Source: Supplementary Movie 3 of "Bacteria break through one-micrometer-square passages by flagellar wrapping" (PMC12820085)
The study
The authors ask how bacteria with flagella behave in passages about as wide as a cell. Their main species, Caballeronia insecticola, is a gut symbiont of the bean bug Riptortus pedestris and must cross a very narrow gut passage to reach the host's symbiotic organ. They built a silicone (PDMS) microfluidic device, called Q-1D, to mimic that passage.

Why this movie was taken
It is the basic recording of wild-type C. insecticola in the device; other movies show a mutant and other species the same way. The channels are straight, about 1 µm wide and deep, parallel to the horizontal axis, and filled with medium thickened with methylcellulose. A drop of cells was covered with the device, so cells were trapped along the channels rather than entering from the ends. Single panel, phase contrast, no fluorescent marker; flagella are not labelled. Field 300 × 300 µm, scale bar 20 µm. The printed clock runs from 0.0 to 24.8 s, about 0.2 s per frame. The paper does not identify the bright spots and rings.

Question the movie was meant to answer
How do wild-type cells behave when confined in these narrow channels?

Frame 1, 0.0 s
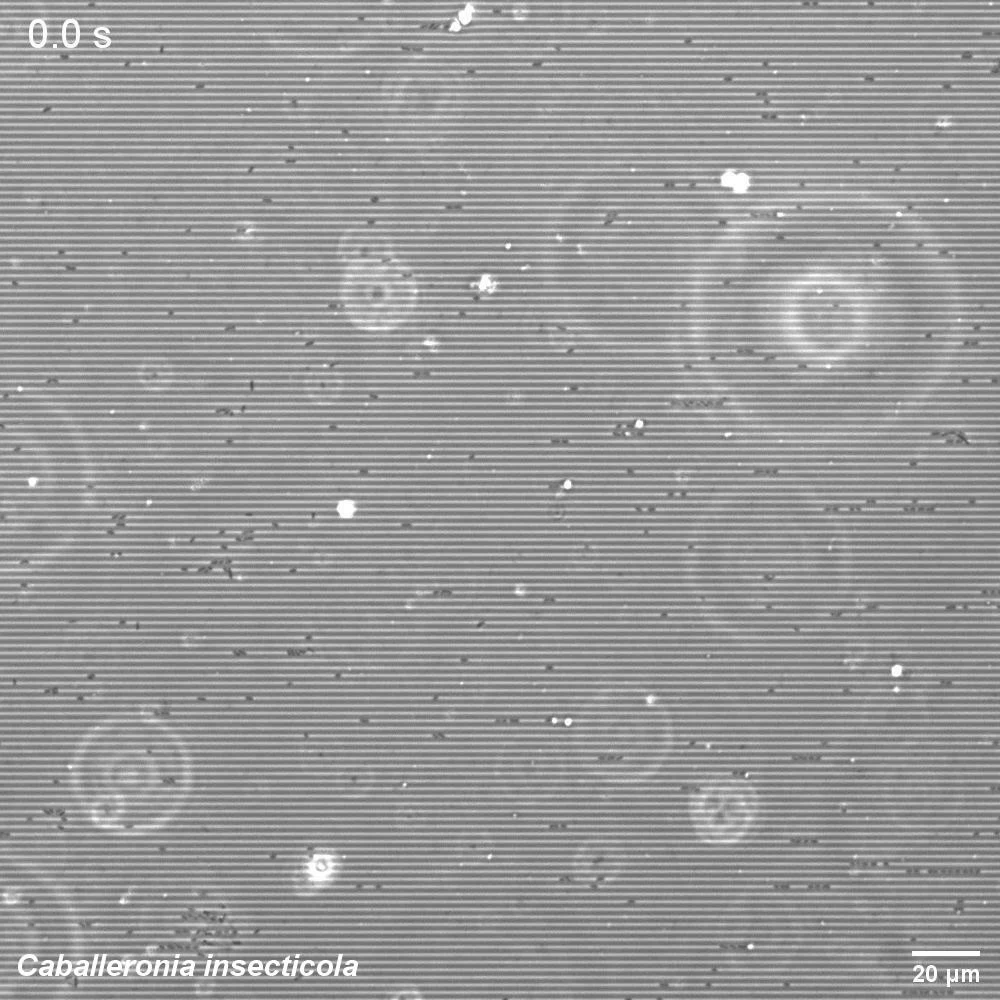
Wild-type *Caballeronia insecticola* cells sit in passages about as wide as a cell, standing in for the narrow gut passage they must cross to colonise the bean bug. The cells are short rods, seen here as dark bodies because they are optically denser than the medium; their flagella cannot be seen. In other work, this species swims with a tuft of polar flagella driven by rotary motors, which can push from behind or wrap around the body and turn like a screw thread. In a channel this tight, the walls add drag and leave little room for a trailing bundle or for turning round, while methylcellulose thickens the medium. The experiment asks whether the motors can still move the cell, and whether it can back out.

At the start, most rods lie lengthwise along the channels, so the walls have already limited them to essentially two directions. Many are alone, but others sit end to end in files of several cells, where one could probably block the next. A few rods lie across the ridges or in tangled groups, and are probably not properly seated in a channel. Because cells were trapped in place, this spread reflects loading rather than migration. One frame cannot tell swimmers from stalled or dead cells.

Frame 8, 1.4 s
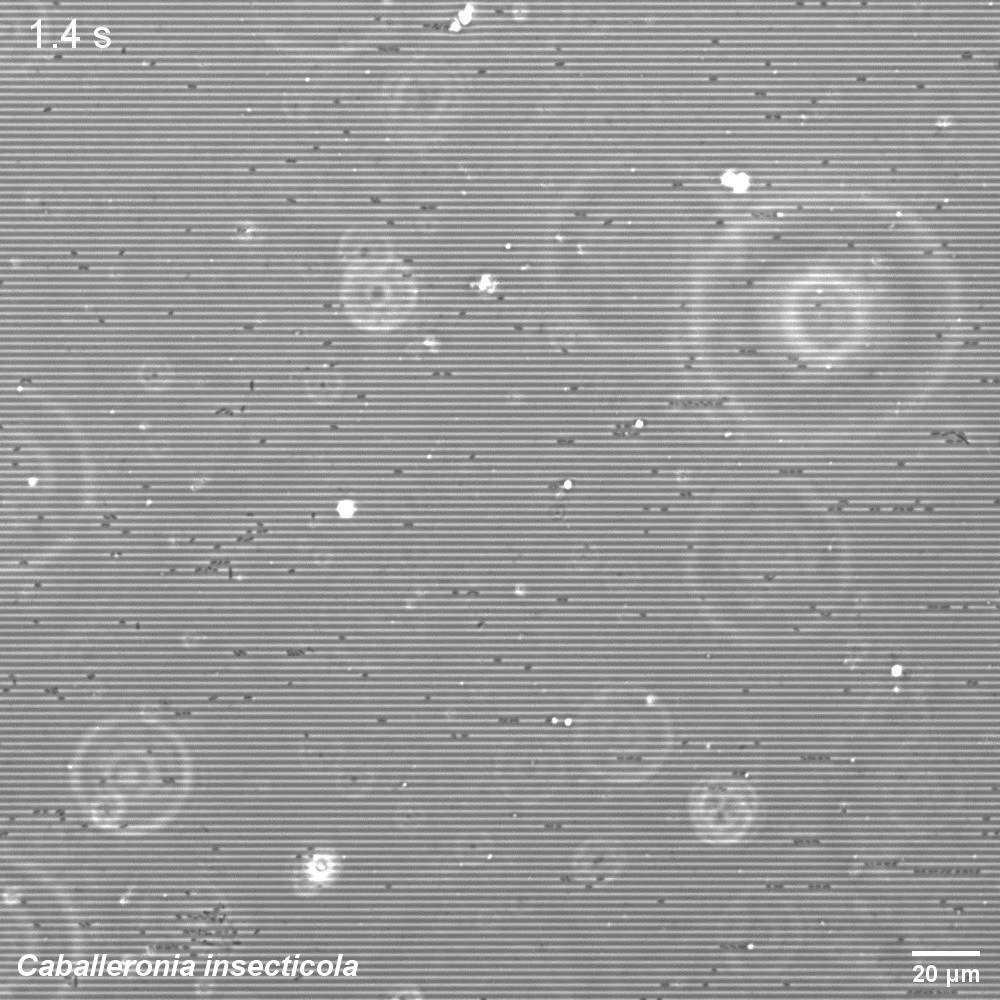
Many wild-type cells are actively swimming along the channels, so their flagellar motors still produce useful thrust despite the tight walls and thick medium, and some already change direction. Of about 140 lone rods, roughly 80 move more than 1 µm in 1.4 s, typically at 1-8 µm/s, in steady steps far too large for Brownian jitter. Rods in neighbouring channels travel in opposite directions, which argues against bulk flow carrying them all.

At least nine lone rods swim one way and then back. One covers about 7.5 µm, then returns about 2 µm, with no other cell within 30 µm to push it. A rod can hardly turn its body round in a passage this tight, so its motors have probably reversed and driven it backwards.

Other rods barely move, including those lying across the ridges and the tangled groups; these may be stuck, poorly seated or without working motors. Files vary too: one short file slides about 5 µm with its cells still close together, while a long one hardly shifts. Front cells may be pushed from behind, or all may swim together. Whether flagella trail or wrap the body cannot be seen here.

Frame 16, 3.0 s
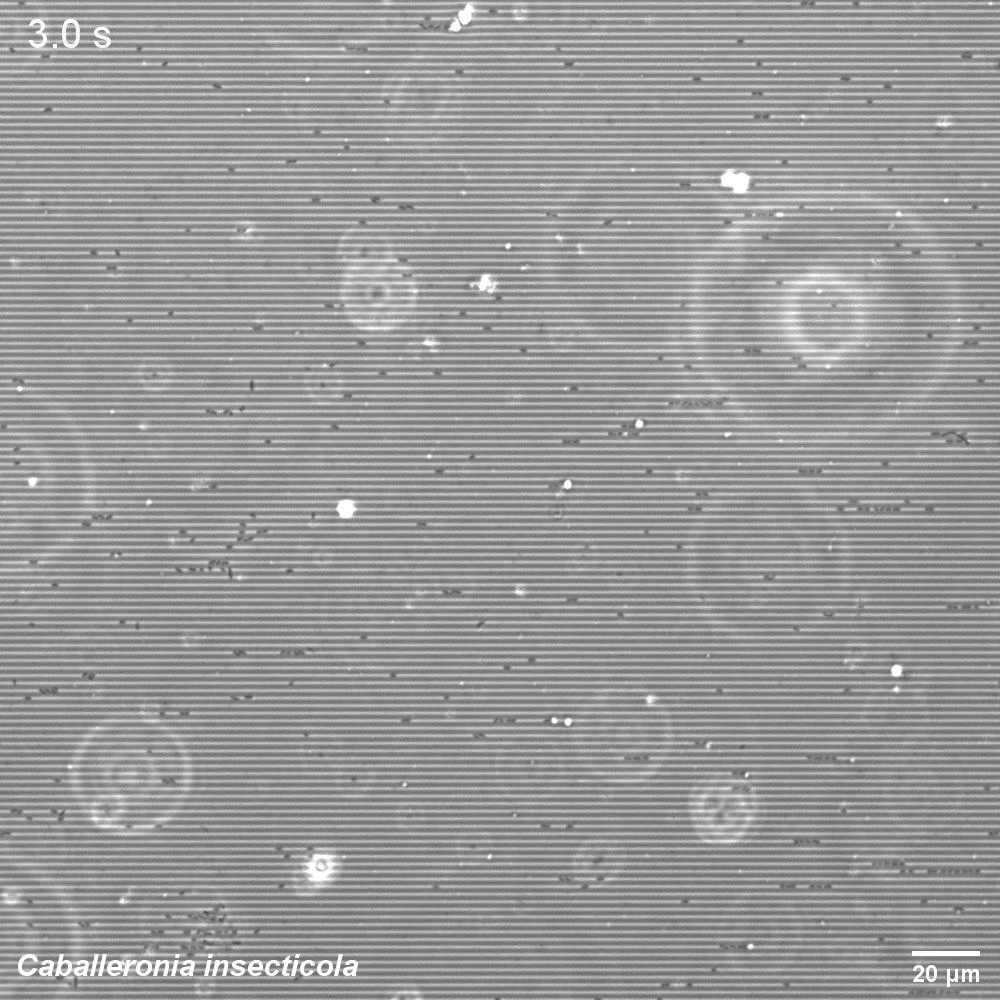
Wild-type cells keep swimming and reversing along their channels, so confinement has neither stalled their flagellar motors nor committed a cell to one direction. Moving lone rods typically run at 1-9 µm/s, in both directions across the array, and at least eleven of about 80 turn back within this 1.6 s. One, alone in its stretch of channel, swims about 7 µm, then about 6 µm the opposite way. With no neighbour to push it and no room to turn round, it has probably switched its motors. The cells lying across the ridges stay put, consistent with their being poorly seated or stuck.

Short files now tell us more. One pair and several files of about three cells each travel roughly 6-7 µm, nearly as far as lone swimmers, with the cells still close together. If one cell were pushing inert neighbours, their added drag should slow the file, so most members are probably contributing thrust. Other files creep only about 2 µm or remain still, including one about 17 µm long, perhaps because they contain stalled cells or cells pushing against each other. Another long file loosens at one end, where a cell appears to pull ahead, so contact need not mean permanent attachment.

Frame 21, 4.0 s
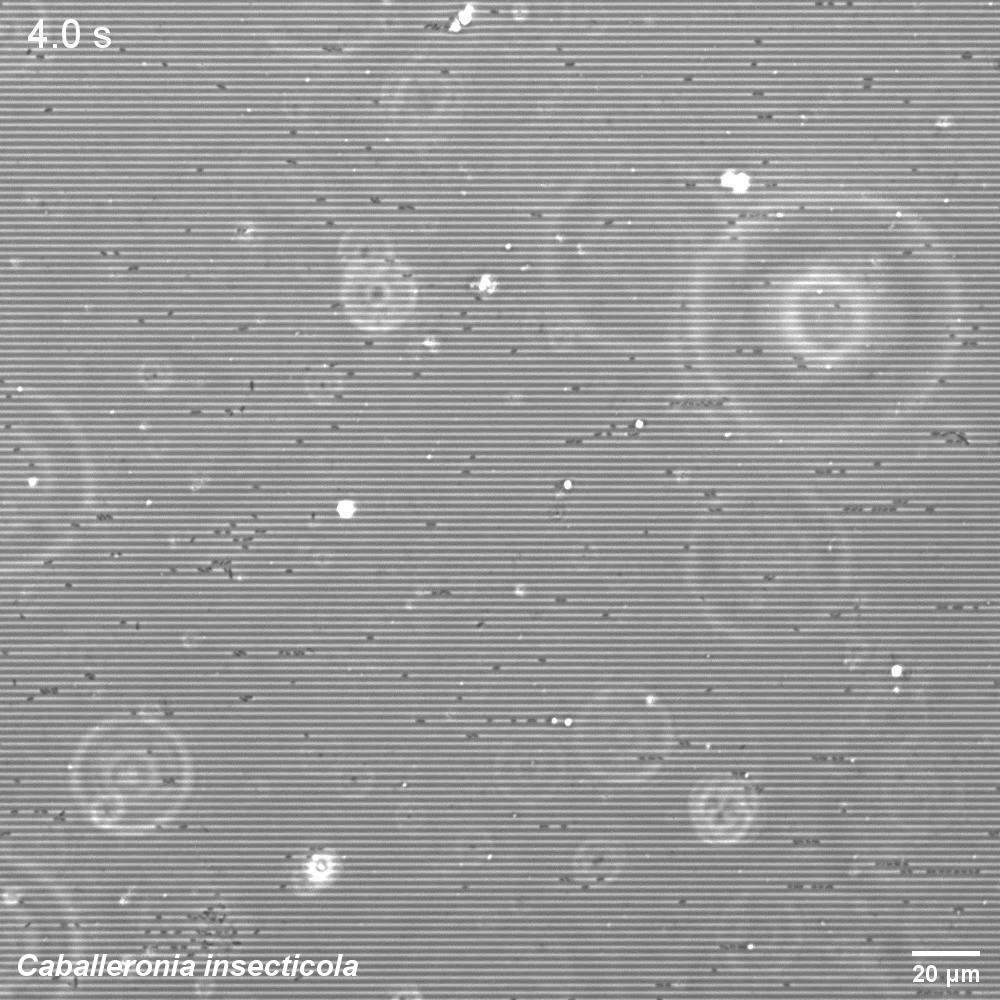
Contact between wild-type cells proves reversible: some files are now coming apart as their members swim independently. One compact file, about 7 µm long, loosens within 1 s into separated rods spanning roughly 15 µm, spreading both ways along its channel. The front rod swims about 6 µm ahead, toward a cell stopped at a bright body. The rear rod moves about 2-3 µm the other way and then turns back. In another small group, one rod moves about 3 µm away while its neighbour hardly shifts. The separation suggests that at least some cells were only touching rather than joined as dividing pairs, and opposite motion within one channel points to each cell's own motors.

Lone swimmers keep turning too. One isolated rod moves about 2 µm, then about 3 µm back, with no other cell within roughly 20 µm, so a push from a neighbour cannot explain it. Speeds differ widely: many moving rods cover 3-5 µm in this second, while the fastest cover 10-13 µm, in opposite directions. Differences in thrust or fit against the walls could explain this. The 17-µm file remains stalled.

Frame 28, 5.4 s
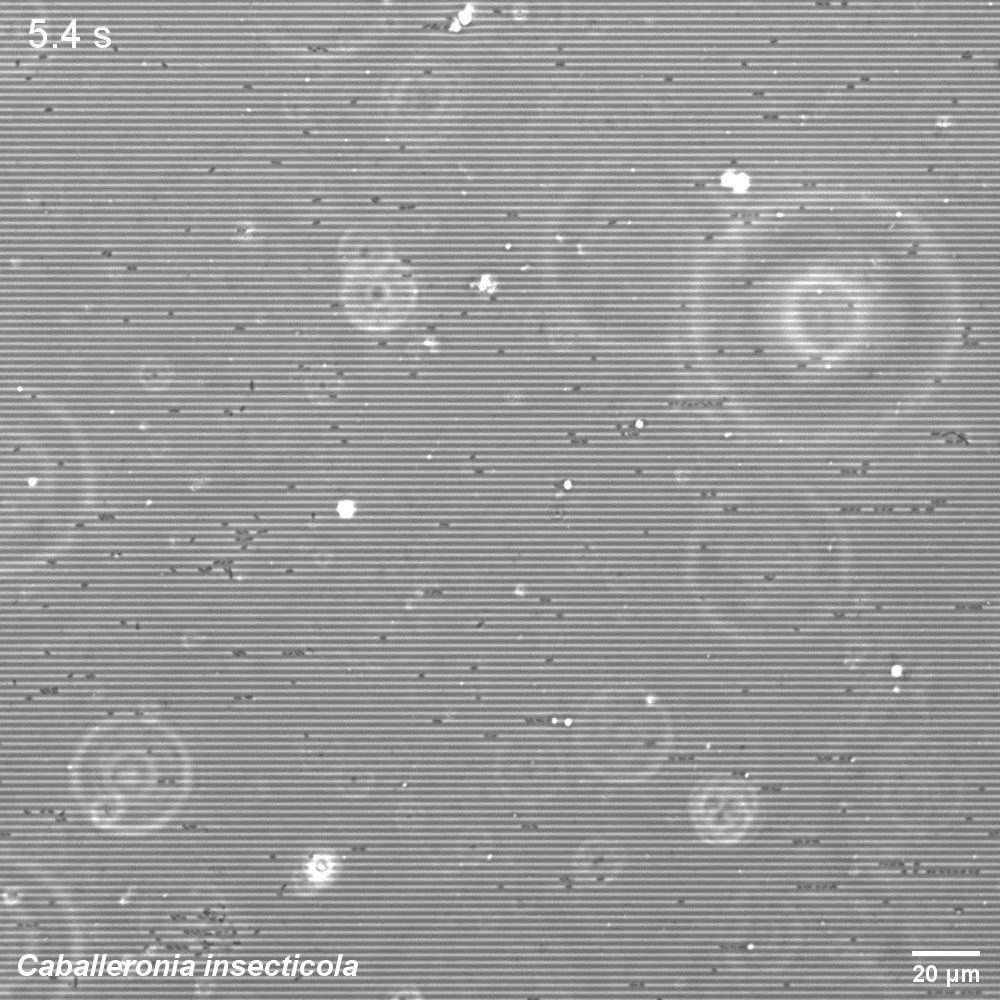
Swimming wild-type cells are now being gathered into files where their channel appears obstructed. Several separate rods, strung over roughly 15-20 µm, close into a file about 7-8 µm long against an unidentified bright body. One of them is the rod that had just moved away and turned, so a reversal can also bring a cell back to a blockage. Rear cells probably keep swimming after the front cell stops, and the walls leave no room to pass. In another channel a lone rod has reached a different bright body and stays pressed there. Near one edge of the field a loose 12-µm file tightens to about 8 µm with no obstacle evident. Files therefore form as well as break up, and some stalls may reflect blockage rather than failed motors.

Elsewhere thrust is sustained: two files of about three cells advance 7-9 µm in 1.4 s, about 5-6 µm/s, still intact, and most moving lone rods swim at 1-8 µm/s. Several lone rods reverse; one, with its stretch of channel to itself, runs about 7.5 µm and then more than 6 µm back. The 17-µm file remains stalled. Cells can therefore back up in an open channel; whether one pressed against an obstacle can do so is not yet shown.

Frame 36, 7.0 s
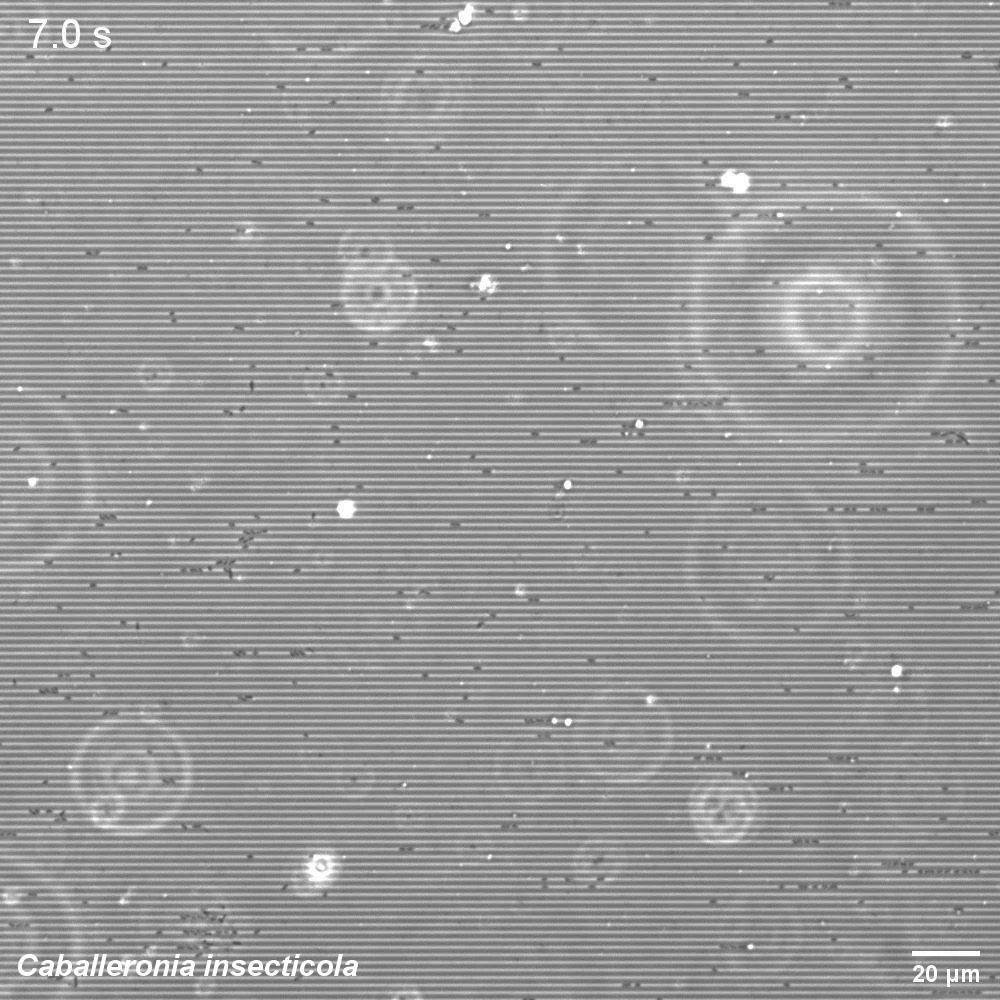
A blocked wild-type cell now backs away from an obstacle by itself. The lone rod that had been pressed against a bright body for about 2.5 s has withdrawn about 3 µm, with no other cell in its stretch of channel to pull or push it. It can hardly have turned round, so motor reversal is the likely cause. In an open channel another lone rod swims about 10 µm, then 4 µm back; at least thirteen isolated rods reverse in this interval.

Files are still trading members. The formerly stalled 17-µm file begins to open at one end, with a gap between its rods, so at least some members can still move, probably after being jammed by cells pushing against each other. One rod leaves a touching pair by roughly 5 µm while its partner hardly shifts. By contrast, the file against the other bright body remains packed at about 7-8 µm; its cells probably keep pushing, or have stalled there.

Propulsion has not weakened: an intact short file travels about 7-8 µm in 1.6 s, and some lone rods cover 13-16 µm, near 8-10 µm/s. In one channel, a pair swimming as a unit and a loose group close a 30-µm gap to about 18 µm. With no room to pass, they should soon meet.

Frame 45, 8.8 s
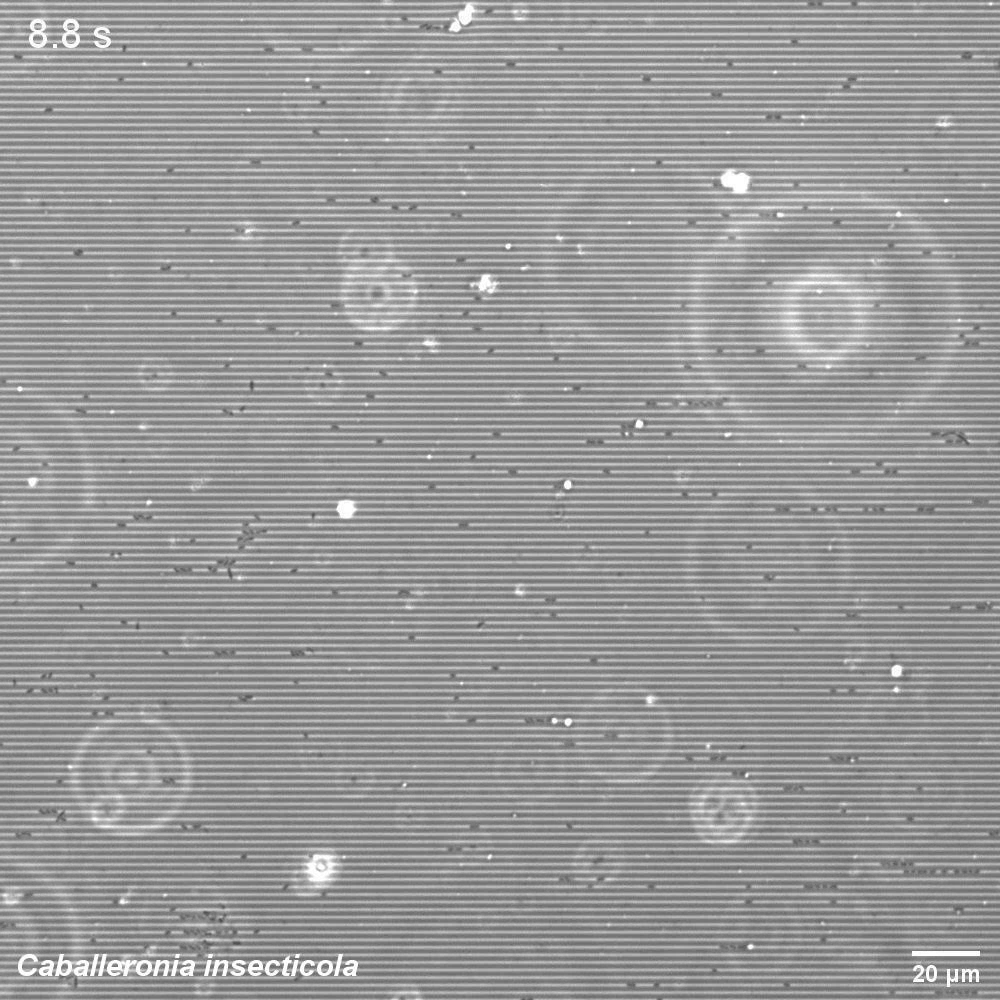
Wild-type cells are still swimming under their own power, reversing freely and trading places in their files, so jams are temporary for many cells. The lone rod that backed off the bright body keeps going and is now about 14 µm away, so its withdrawal was a real run rather than a rebound. At least fifteen isolated rods turn in this interval; one runs about 12 µm and then 4 µm back. The former 17-µm file opens further, from about 18 to 23 µm, with rods moving out at one end while the other stays put. This supports jamming of live swimmers rather than wholesale motor failure. Elsewhere, a 16-µm file tightens to about 10 µm as its trailing rods catch up with a front that hardly moves.

The approaching pair and loose group close their gap from 18 to about 6 µm but have not met. The group also stretches, as its leading cells pull ahead of those behind.

One compact short file travels about 10-11 µm in 1.8 s, near 6 µm/s, while the fastest lone rods cover about 20-24 µm, near 11-14 µm/s. The file against the other bright body stays packed. Rods leaving jams could have reversed or already faced outward, but reversal by lone swimmers shows that the first is within their repertoire.

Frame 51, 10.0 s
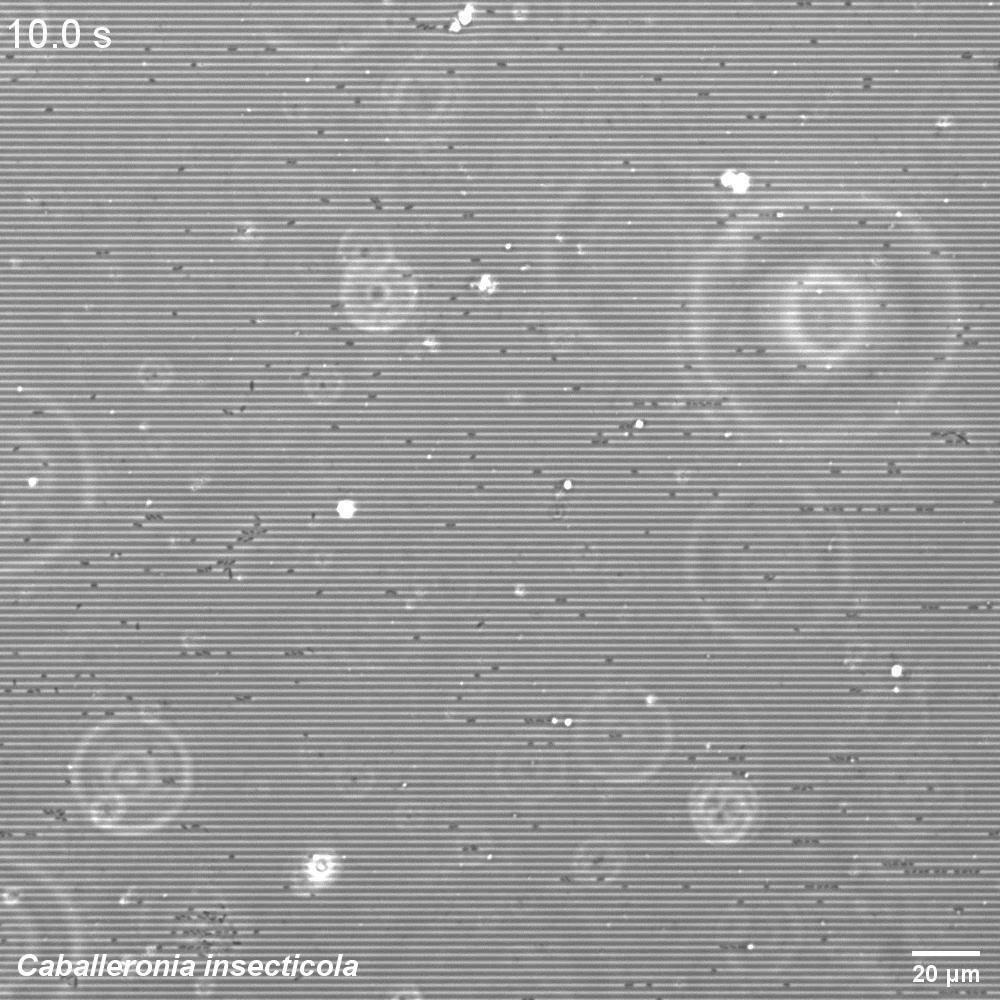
Wild-type cells respond to an open channel and to a blocked one with the same ability, swimming either way along it. The lone rod that backed off a bright body turns again about 17 µm out and is now heading back, roughly 6 µm on its way. Nothing lies near it where it turns, so the turn is the cell's own, probably another motor reversal.

In the head-on encounter the pair still advances, by about 7 µm, but the near end of the group moves back about 4 µm. Their gap shrinks only from about 6 to 3 µm, and the group shortens from about 37 to 33 µm. The near cells may have reversed or been pushed through the medium; the frames cannot separate these.

Elsewhere, two or three rods swim about 6 µm and pack against the tangled group containing a rod lying across the channels, so poorly seated cells may also act as obstacles. At the same time one rod leaves that file the other way and is already about 14 µm out. The former 17-µm file opens further, to about 27 µm, with rods leaving at the same end.

Thrust is sustained: lone rods cover about 10-17 µm in 1.2 s in opposite directions. The file against the other bright body stays packed.

